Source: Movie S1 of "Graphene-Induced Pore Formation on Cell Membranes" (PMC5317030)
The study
The authors expose cultured mammalian cells, mainly human lung A549 cells and mouse Raw264.7 macrophages, to graphene oxide (GO) nanosheets, mostly single-layered, about 1 nm thick and 200-700 nm wide. They examine the cells by viability assays, light and electron microscopy, and use computer simulations to study how graphene interacts with lipid membranes.

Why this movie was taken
It follows the same living cells over time, alongside still images taken at fixed times. A549 cells were seeded in a confocal dish for 24 h, then 50 µg/ml GO was added. Whether this dish was serum-free is not stated. Single panel, greyscale transmitted light, with no fluorescent marker mentioned; no untreated control in this file. Imaging began 2 h after GO was added, one frame every 10 min, 101 frames. The printed clock (minutes:seconds) runs from 120 to 1120 min; the supplement says 120 to 1100 min. Scale bar 20 µm.

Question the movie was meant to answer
Does the appearance of A549 cells change during prolonged exposure to GO, and if so, how and when?

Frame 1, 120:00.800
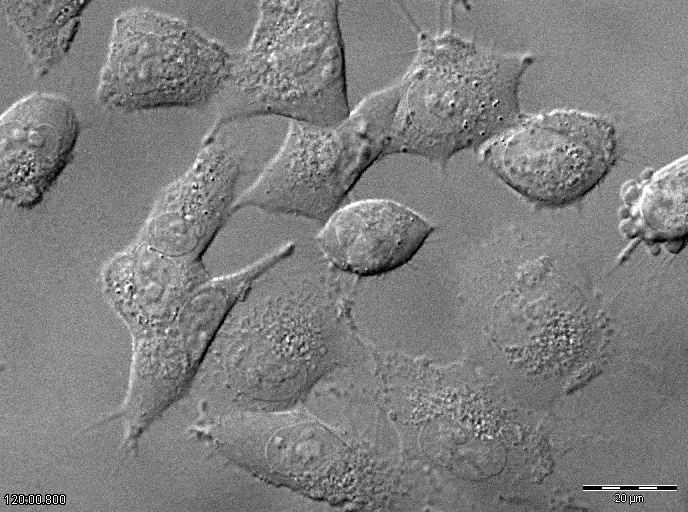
These are A549 cells, a human lung carcinoma line with alveolar type II character, held to the dish by integrin adhesions and shaped by a contractile actin cortex under the plasma membrane. That membrane, with its ion pumps and channels, also keeps cell volume steady. GO sheets meet it first: in other work, graphene materials adsorb to membranes, are endocytosed, or disrupt and extract lipids. The movie asks whether prolonged contact eventually shows as altered spreading, volume, vacuoles or surface form.

After two hours in GO, most cells still look structurally intact and attached. Some are very flat, with smooth nuclear outlines, distinct nucleoli and granules clustered beside the nucleus, probably lysosomes, lipid droplets, mitochondria and lamellar bodies. Others are polygonal or spindle-shaped, touching neighbours and anchored by tapered processes and fine fibres; a few are compact and thicker, giving stronger relief in this transmitted-light contrast. The exception is a thick cell at the field's edge bearing a cluster of round blebs, where membrane has probably bulged off a weakened or over-contracting cortex. That could be early injury, but also division or respreading. Single GO sheets are too thin to identify here, and without a pre-exposure frame or untreated dish, neither this cell nor the mixture of shapes can be attributed to GO.

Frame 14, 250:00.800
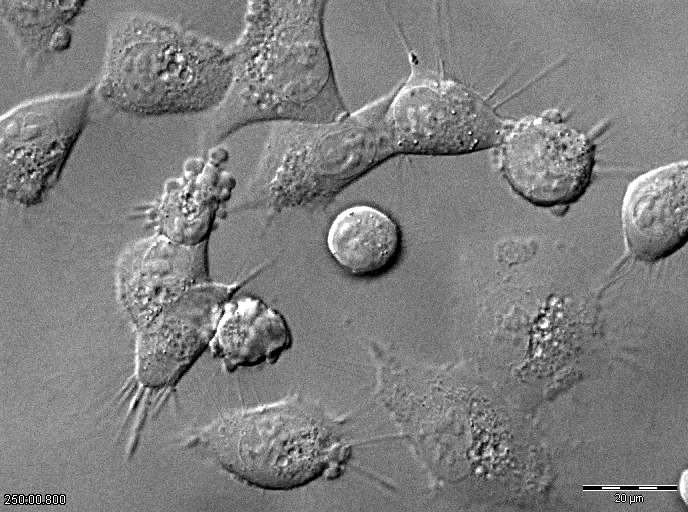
Many of these cells are now losing spread area, probably because actomyosin tension is outpulling their adhesions. Margins draw in over the two hours, leaving retraction fibres still tethered to the dish, and one lens-shaped cell gradually becomes a smooth sphere. That could be mitotic rounding, but no chromosome plate or division is seen.

One very flat cell fails far faster: still spread at 190 min, by 200 it has collapsed into a compact, heavily blebbed body, which is denser and less lobed by 250. This resembles apoptotic contraction, in which caspase-activated ROCK drives myosin, though no death marker confirms it. Blebbing has also begun in three others, in one of them only as a small knot at its tip, but is not necessarily fatal: the edge cell flagged earlier lost its blebs by 150 min and stayed smooth, so that was reversible.

Perinuclear vesicles coarsen in several cells, perhaps swollen endolysosomes, possibly holding GO. Without controls, GO cannot be separated from imaging or culture stress.

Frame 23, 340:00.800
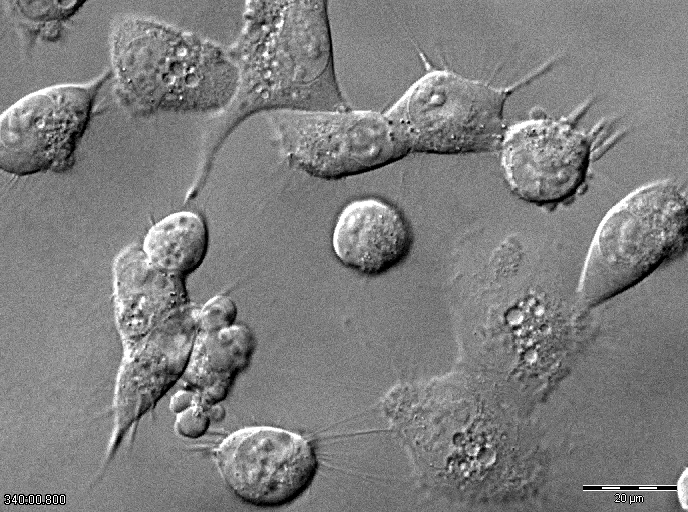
The collapsed cell is still throwing out and taking back large blebs, so it is not yet breaking up. Its compact state was brief: from 260 min it pushes out new lobes, a smooth sphere about 10 µm across bulges at 290 and is gone by 300, and an oval body that looks almost detached at 320 is replaced by lobes lying against the cell at 330–340. Contractile force acting on a weakened cortex probably drives this; no death marker shows whether the cell is apoptotic.

Its blebbing neighbour takes another course. Blebbing persists to 310 min, then stops within ten minutes, leaving a smooth, vacuole-filled dome. The cortex may have recovered, or lost the ATP needed for contraction while the cell swells; the frames cannot decide. The cell below them rounds up mainly between 260 and 280 min, held by retraction fibres. In contrast, the edge cell that stopped blebbing earlier draws its fibres into a broad tapered process reaching the flat vacuolated cell, so it is still attached and able to change shape.

Perinuclear vacuoles enlarge to a few micrometres even in cells that stay flat, so vacuolation does not require rounding. Endolysosomal fusion or osmotic swelling is likely; GO inside is unproven. The isolated sphere has stayed round for 90 minutes without dividing, making normal mitosis less likely.

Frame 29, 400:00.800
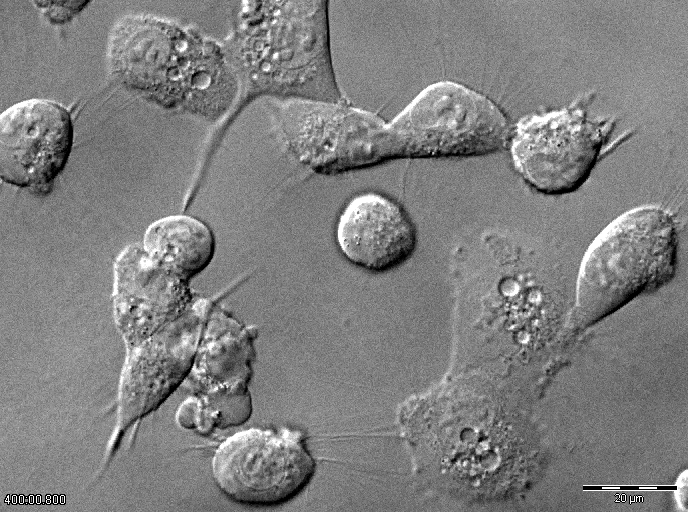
Adhesion loss is spreading through the group while the most damaged cell stays mechanically active. That cell's lobes are not steadily shed: the lower cluster is down to one body by 370 min, a new lobe bulges out at 380 and is mostly gone by 390, and broad lobes appear below by 400. In other cells a bleb retracts within minutes once a cortex re-forms inside it [PMC4632591], so frames ten minutes apart probably show successive blebs. Such turnover probably needs working actomyosin and some ATP; apoptosis remains possible but unproven.

Elsewhere, retraction is slower and steadier. The left-edge cell loses its tapered process and rounds, mostly by 370, while the angular cell beside the blebbing sphere pulls in its corners and becomes a smooth dome fringed with fine fibres. The blebbing sphere keeps a rough, active surface and a defined nucleus.

In the still-flat cells, some vacuoles enlarge, one to about 4 µm, consistent with fusion or fluid uptake. The isolated sphere remains undivided after another hour.

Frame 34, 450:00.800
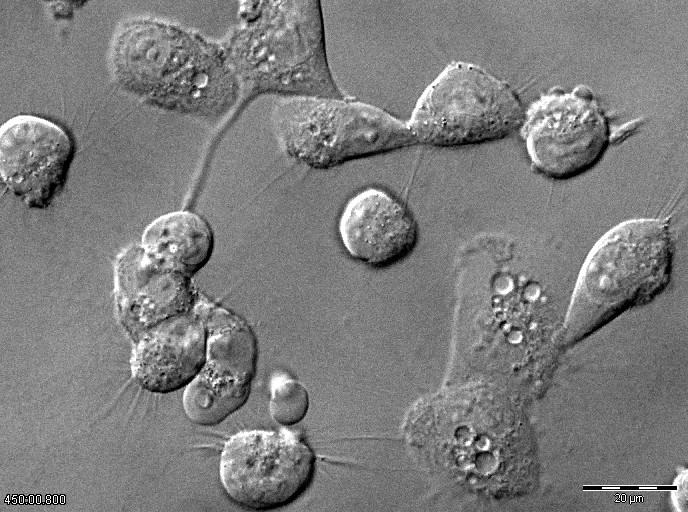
The most damaged cell now probably sheds part of itself. Its lower lobes narrow at the neck by 410 min and shift from one side to the other as they turn over. By 440 a lobed body roughly 8–10 µm across lies clear of the cell, and at 450 it has moved and tilted partly out of focus, though an unresolved tether is possible. The remaining cell smooths and lengthens, with one broad lobe still bulging below. Shedding fits apoptotic-body formation, but pinched-off blebs from an injured cell would look similar.

Its spindle-shaped neighbour loses adhesion quickly: the long tail is pulled in mainly between 410 and 430, leaving a rounded body on retraction fibres. The joined pair of cells retracts too, so their broad contact thins to a narrow bridge.

The flat cells remain spread while several vacuoles grow, the largest to about 5 µm, so swelling continues apart from detachment. The blebbing sphere still turns over small blebs, implying that its cortex remains contractile.

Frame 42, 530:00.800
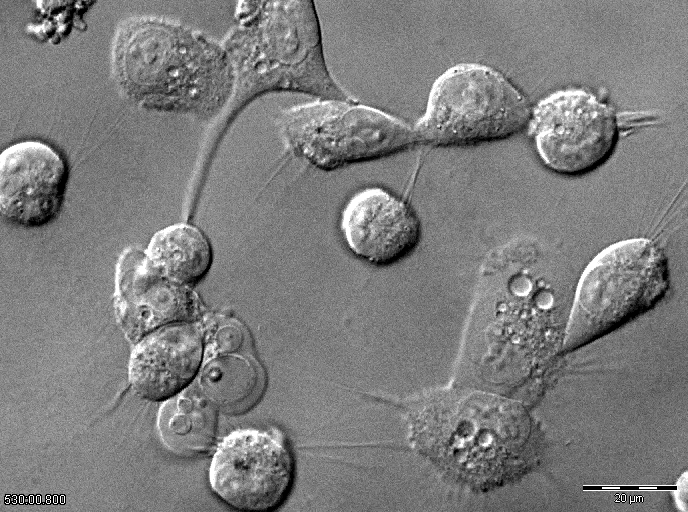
The most damaged cell has probably stopped active blebbing and gone on to necrotic failure. At 460 min it still throws out a fresh lobe, but between 480 and 490 it turns pale and flat, as expected if the plasma membrane becomes leaky and cytosol is diluted or lost. Its outline then changes much less, though the lower balloon still varies in size. A sharply outlined sphere about 11 µm across, enclosing one dense body, is probably the swollen nucleus and its nucleolus. The dense body shifts position, so a giant vacuole remains possible. If it is the nucleus, its unfragmented state weakens my apoptotic reading, although necrosis can follow apoptosis. The lobed body that lay clear of the cell cannot be followed past 450 with certainty: a blurred object near the rounded cell below at 470–480 may be it, gone by 490, so it either drifted away or was never fully separate.

A second cell collapses abruptly. Its margin, cut off by the field's upper corner, is quiet through 500, but by 510 it is a heavily blebbed mass, and it stays so.

Elsewhere, the blebbing sphere keeps only a few small blebs, and the left-edge cell becomes smooth by about 490. The upper flat cell narrows while keeping its large vacuoles, but the largest in the lower flat cell shrinks, so vacuole growth is not one-way.

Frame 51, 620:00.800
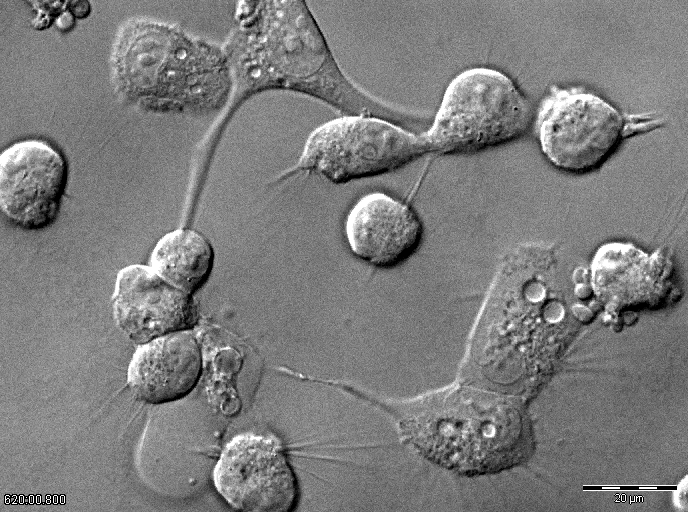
Cells are diverging: some fail abruptly while neighbours still drive new protrusions. The tapered cell beside the vacuolated flat cell, which is the edge cell that lost its first blebs by 150 min, looks intact at 610 min, but by 620 it has lost its tail and contracted into a body studded with small round blebs. Its earlier recovery therefore did not last. This repeats the first cell's collapse and fits apoptotic, myosin-driven contraction, unproven without a death marker.

The earlier damaged cell now resembles a necrotic ghost. Between 540 and 560 its vesicles leave the lower balloon and gather into a small column inside the upper compartment, whose thin envelope stays in place. The balloon expands to about 20 µm long, nearly empty, then rounds out slowly, probably as pressure and fluid redistribute. The supposed nucleus is still there at 550 and gone by 560, so it may have been a giant vacuole or a swollen nucleus that burst.

The lower flat cell extends a thin process roughly 17 µm, fastest after 600, and the large spread cell near the top sends a branch along the joined pair. Both still assemble cytoskeleton and adhesions, so vacuolation does not mean imminent death.

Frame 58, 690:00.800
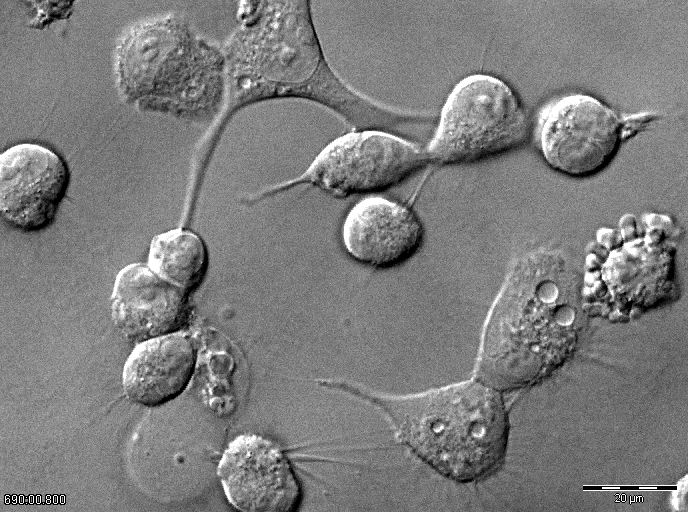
The collapsed tapered cell stays in strong cortical contraction: its blebs go from a few uneven clusters to a nearly complete crown of lobes about 3–5 µm across by 690 min, around a smaller, rougher core. Their arrangement keeps changing, so cytoskeletal force is probably still at work. This fits apoptotic blebbing better than the first cell's few large balloons, but no marker or clear nuclear fragmentation confirms it.

The lower flat cell's process is only partly stable. Its tip pulls back about 9 µm, mostly between 630 and 660, leaving a faint fibre, so the newest adhesions probably could not hold against contraction, but the thicker shaft stays out. Both flat cells narrow, and their shared border shrinks to a short neck, while the upper cell's two large vacuoles persist. In contrast, one cell of the joined pair lengthens a tapered process, so protrusion has not ceased everywhere. The blebbing sphere withdraws its last blebs and is smooth by 690, its nuclear outline clear, so its blebbing was reversible.

The necrotic balloon rounds out to about 20 µm wide, with a loose particle shifting inside, consistent with largely fluid contents.

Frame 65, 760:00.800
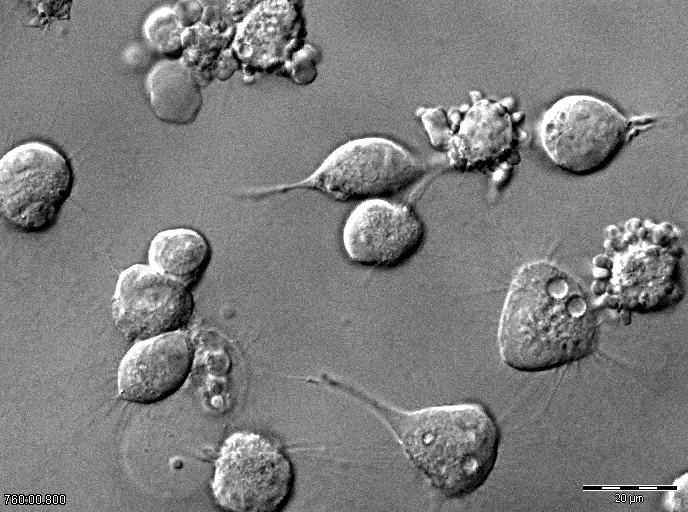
Abrupt collapse now overtakes three more cells within 40 minutes, faster than at any earlier stage. The thicker cell of the joined pair goes between 710 and 720 min, and the grainy flat cell near the top between 720 and 740. The large spread cell touching it pulls back one branch by 750, then loses its long process and balls up by 760. Such speed implies sudden myosin-driven contraction with adhesion failure, again apoptosis-like but unproven. These cells touched, so a signal may have passed between them, but independent cells reaching a shared threshold would look similar.

The outcomes differ: the joined-pair cell's core shrinks and its lobes become small and irregular, while the grainy cell swells a smooth balloon about 11 µm wide by 750, recalling the first cell. The earlier tapered cell still rearranges its crown of blebs.

Several already rounded cells stay smooth and intact, so slow rounding does not lead promptly to collapse. The vacuolated pair separates by 740, but both cells survive.

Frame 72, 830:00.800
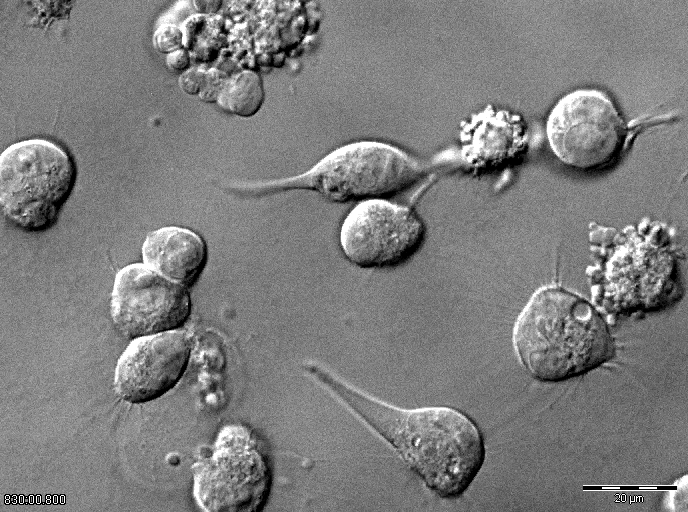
The cells that collapsed recently are still contracting and remodelling, not going straight to lysis. The joined-pair cell condenses into a body about 14 µm across, mainly between 800 and 820 min, as its irregular lobes give way to a tight coat of blebs around 2 µm wide. This shrinkage fits apoptosis, which remains unproven. In the upper cluster, the balloon stretches into a lobed chain by 780, shortens, and by 830 has become several smaller lobes. Unlike the first cell's persistent ghost, it probably still has a working cortex; its larger neighbour is now covered in fine blebs.

The granular sphere beside the ghost pushes out a lobe by 800 that broadens to about 9 µm, so a long-rounded cell can bleb anew.

The upper flat cell rounds further. One of its two vacuoles shrinks by 770 and is gone by 780, suggesting fusion, fluid loss or emptying at the surface. The lower flat cell keeps its process, which thickens at its base, so it still holds the dish. A smooth nuclear outline in the right-hand rounded cell argues against mitosis there.

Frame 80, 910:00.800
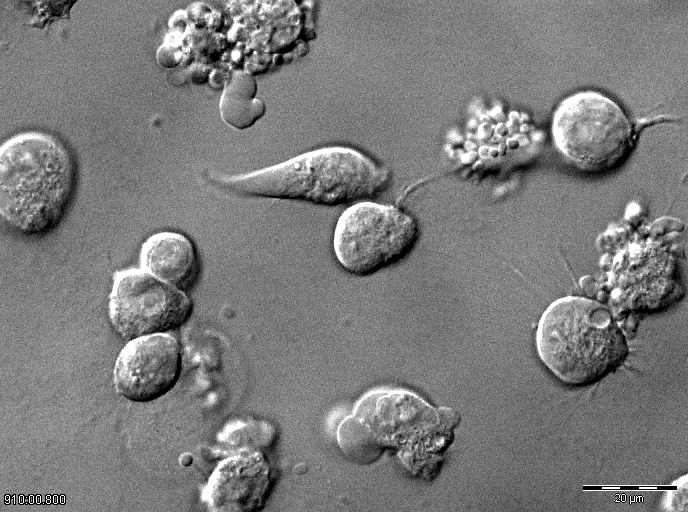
The long-surviving lower flat cell finally fails, and fast. From 860 to 880 min its process broadens and holds the dish; by 900 most of it has been pulled in, and by 910 the cell is an irregular, granular body with smooth balloons, one roughly 9 µm wide. Sudden contraction followed by membrane lifting off the cortex would explain this. Vacuolation and late protrusion therefore gave it no lasting protection.

The condensed joined-pair cell loosens from about 14 to 20 µm across as its tight bleb coat becomes a cluster of larger, rounder lobes, so the shrinkage I reported was transient. This resembles apoptotic fragmentation, but separation of the lobes is not clear. Its tapered partner instead widens its process into a broad wedge, while their connection thins and largely disappears by 910.

The upper cluster keeps exchanging balloons, and the granular sphere by the ghost nearly splits into two masses by 910. Several smooth, rounded cells remain stable, including the one with the persistent vacuole.

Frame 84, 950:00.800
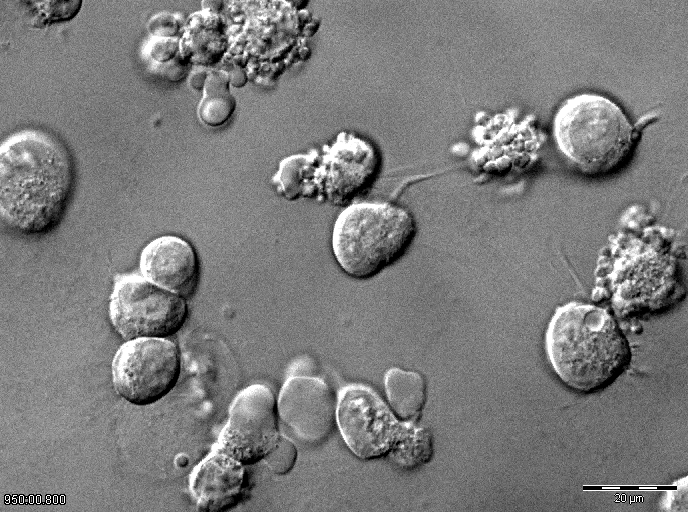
The last clearly elongated cell in view now fails. The tapered partner of the joined pair keeps its wedge shape to 930 min, with its tail slightly shortened. By 940 it has contracted from about 40 to 22 µm long and is covered in blebs. Actomyosin has probably overwhelmed its remaining adhesions, so its recent widening was no recovery.

The lower cell, which collapsed at 910, keeps inflating smooth balloons. At 930 a clear margin separates its outer membrane from an inner granular boundary, supporting membrane lifting off the cortex and filling with organelle-poor cytosol. Its balloons change place and number at every step, and by 950 one about 12 µm wide looks nearly detached, though a tether is possible. Such large, clear balloons suit oncotic injury better than compact apoptotic bodies, but no marker decides.

The granular sphere by the ghost did not split as it seemed to be doing: its lobe stays attached, with a clear cap above a granular base. The vacuolated round cell loses several retraction fibres yet remains smooth, as do the other intact spheres.

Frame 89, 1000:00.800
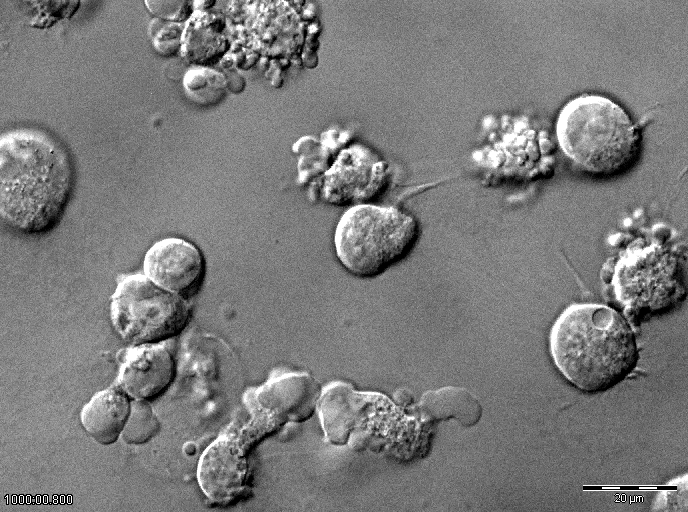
A long-rounded, smooth cell now fails, so rounding delays this kind of collapse but does not prevent it. The lowest sphere of the column beside the ghost is still intact at 960 min. By 970 it has contracted into an uneven body with a new lobe. That lobe stretches out on a narrow neck by 980, and by 1000 two balloons about 8–10 µm across hang from a smaller core. Cortical contraction probably drives cytosol out through a weak spot. The two cells above keep smooth surfaces and defined nuclei.

The lower collapsed cell's large balloon blurs at 960 and is gone by 970, so it either lifted off or burst. The cell then pushes clear lobes out at both ends by 1000, with its granules gathered between them. The granular sphere draws into a dumbbell with clear lobes at one end, still joined by a granular neck.

The recently failed tapered partner keeps remodelling its blebs, whereas the vacuolated sphere remains smooth.

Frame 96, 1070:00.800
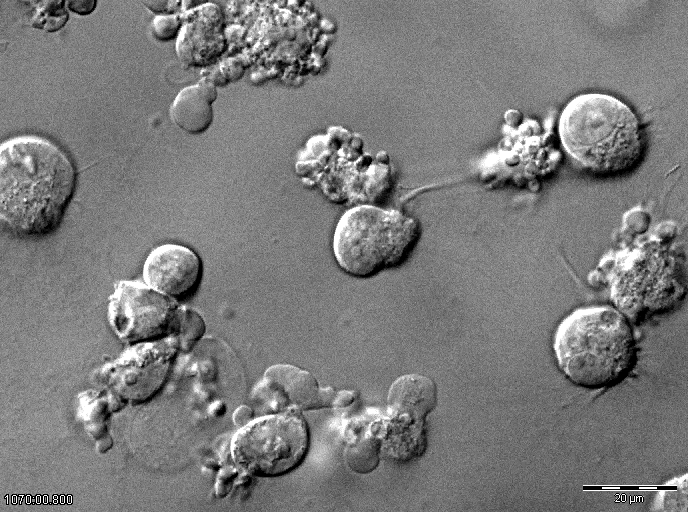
The lowest of the three rounded cells beside the ghost goes on remodelling, and the one above it now begins to change. The lowest cell's main body bulges against its neighbour by 1010 and is elongated and rough by 1040, with a nucleus-like outline still inside, while its two large balloons shrink by 1040 to a small lumpy remnant, probably after they detached, burst or were withdrawn. The middle cell keeps its outline until 1040, apart from an enlarging vacuole-like pit near its edge. By 1050 a clear lobe stands out from its side, and the cell body narrows from about 18 to 14 µm, as if cytosol is pushed out through a weak spot. Only the top cell stays smooth. Injury may pass between touching cells, but staggered arrival at one threshold would look similar.

The granular dumbbell draws back into a smooth oval about 16 µm long by 1050, its granules gathered centrally, with clear lobes still tethered by a thin neck. Failing contraction and fluid entry would explain this. Nearby, the lower collapsed cell's balloons still turn over.

The large vacuolated sphere stays round and keeps its vacuole, only fainter in outline at 1070, so it remains intact.

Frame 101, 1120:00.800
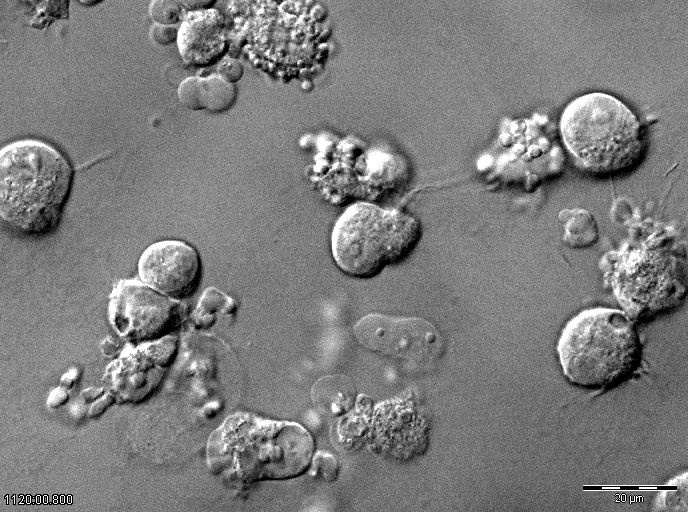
Injured cells now shed large pieces of themselves. The lower collapsed cell's clear balloon stretches away at 1090 min, hangs on a thin neck at 1100, and lies clear of the cell by 1110; by 1120 it is a thin-walled, two-lobed body about 19 µm long holding a few particles. This is membrane-bound cytosol lost from a weakened cortex, more like a giant bleb than a compact apoptotic body. The granular oval loses its tethered lobes out of focus, then swells to about 23 µm with a clear cap, probably by fluid entry. In the column, the lowest cell's balloon remnant scatters into small bodies, while the middle cell's clear lobe becomes a cluster of knobs. The tapered cell that collapsed at 620 also has a lobed body standing apart from it by 1120.

A few rounded cells still keep smooth membranes, among them the vacuolated one. Over the movie these A549 cells take two courses: many round up slowly, while others, spread or already rounded, collapse abruptly into blebbing and ballooning, first at 200 min and mostly after 700. Without untreated cells, GO's share remains unproven.

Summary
A549 cells stay spread by balancing adhesion against actomyosin tension, while the membrane and its pumps hold their volume. At 120 min most cells are flat or polygonal with intact nuclear outlines. Over the next hours they retract, leaving retraction fibres, and by 450 min many are smooth domes or spheres. The flattest cells stay spread longer and accumulate large perinuclear vacuoles.

Collapse is a separate, abrupt step, usually complete within one or two ten-minute frames. One flat cell contracts and blebs between 190 and 200 min, pales by 490, and by 560 is a ghost with a nearly empty balloon about 20 µm long. A cell at the field's corner collapses by 510, a tapered cell by 620, three more between 710 and 760, and the last spread cells by 900–940. Long-rounded cells can fail too: one bulges from 800, another collapses by 970, and its neighbour pushes out a lobe by 1050. Collapsed cells remodel their blebs for hours, probably using residual contractility, and some release cytosol-filled bodies. A few rounded cells remain smooth at 1120 min, and no division was seen.

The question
The movie answers the descriptive question clearly: these cells change profoundly. Spread cells at 120 min have become mostly rounded, some with vacuoles, by 450. At 690 intact rounded or spread cells coexist with a crown-blebbed cell and a ghost. Widespread blebbing and ballooning are evident at 950, with detached bodies at 1120. Change begins within the first two recorded hours, and most collapses follow 700 min.

It does not show the cause. There is no untreated dish or pre-exposure frame, GO itself is not identifiable, and imaging or culture stress could contribute. Without death markers, the damage cannot be assigned to apoptosis or necrosis. One small field also makes the timing approximate.

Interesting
First, collapsed cells take different forms: tight crowns of small blebs (690 min) or large, clear balloons that exclude granules (920–1120). The forms can follow one another, as the first cell goes from many small blebs at 200 to large balloons by 490. This may reflect separate death routes, or one route with falling ATP supply and cortical strength. The difference is clear, its meaning uncertain. Annexin V with a membrane-impermeant DNA dye, caspase reporters, and caspase or ROCK inhibitors would test it.

Second, flat cells grow vacuoles up to about 5 µm (450 min), yet one vacuolated cell survives, rounded, to 1120. Vacuolation therefore does not mark imminent death; it may reflect endolysosomal swelling or macropinocytosis. I am confident of the vacuoles, not their origin. LAMP1 labelling, fluid-phase dextran and correlative electron microscopy for GO would help.

Third, blebbing can be reversible, but recovery need not last. The sphere blebbing at 450 min is smooth by 690 and still intact at 1120, whereas the edge cell that bleb at 120 and is smooth by 150 extends a tapered process, then collapses by 620. Other work attributes bleb retraction to a cortex re-forming inside the bleb within minutes [PMC4632591]; that repair is likely here but unproven at one frame per ten minutes. Faster imaging of actin and calcium in many cells, with and without GO, would show what separates recovery from collapse.

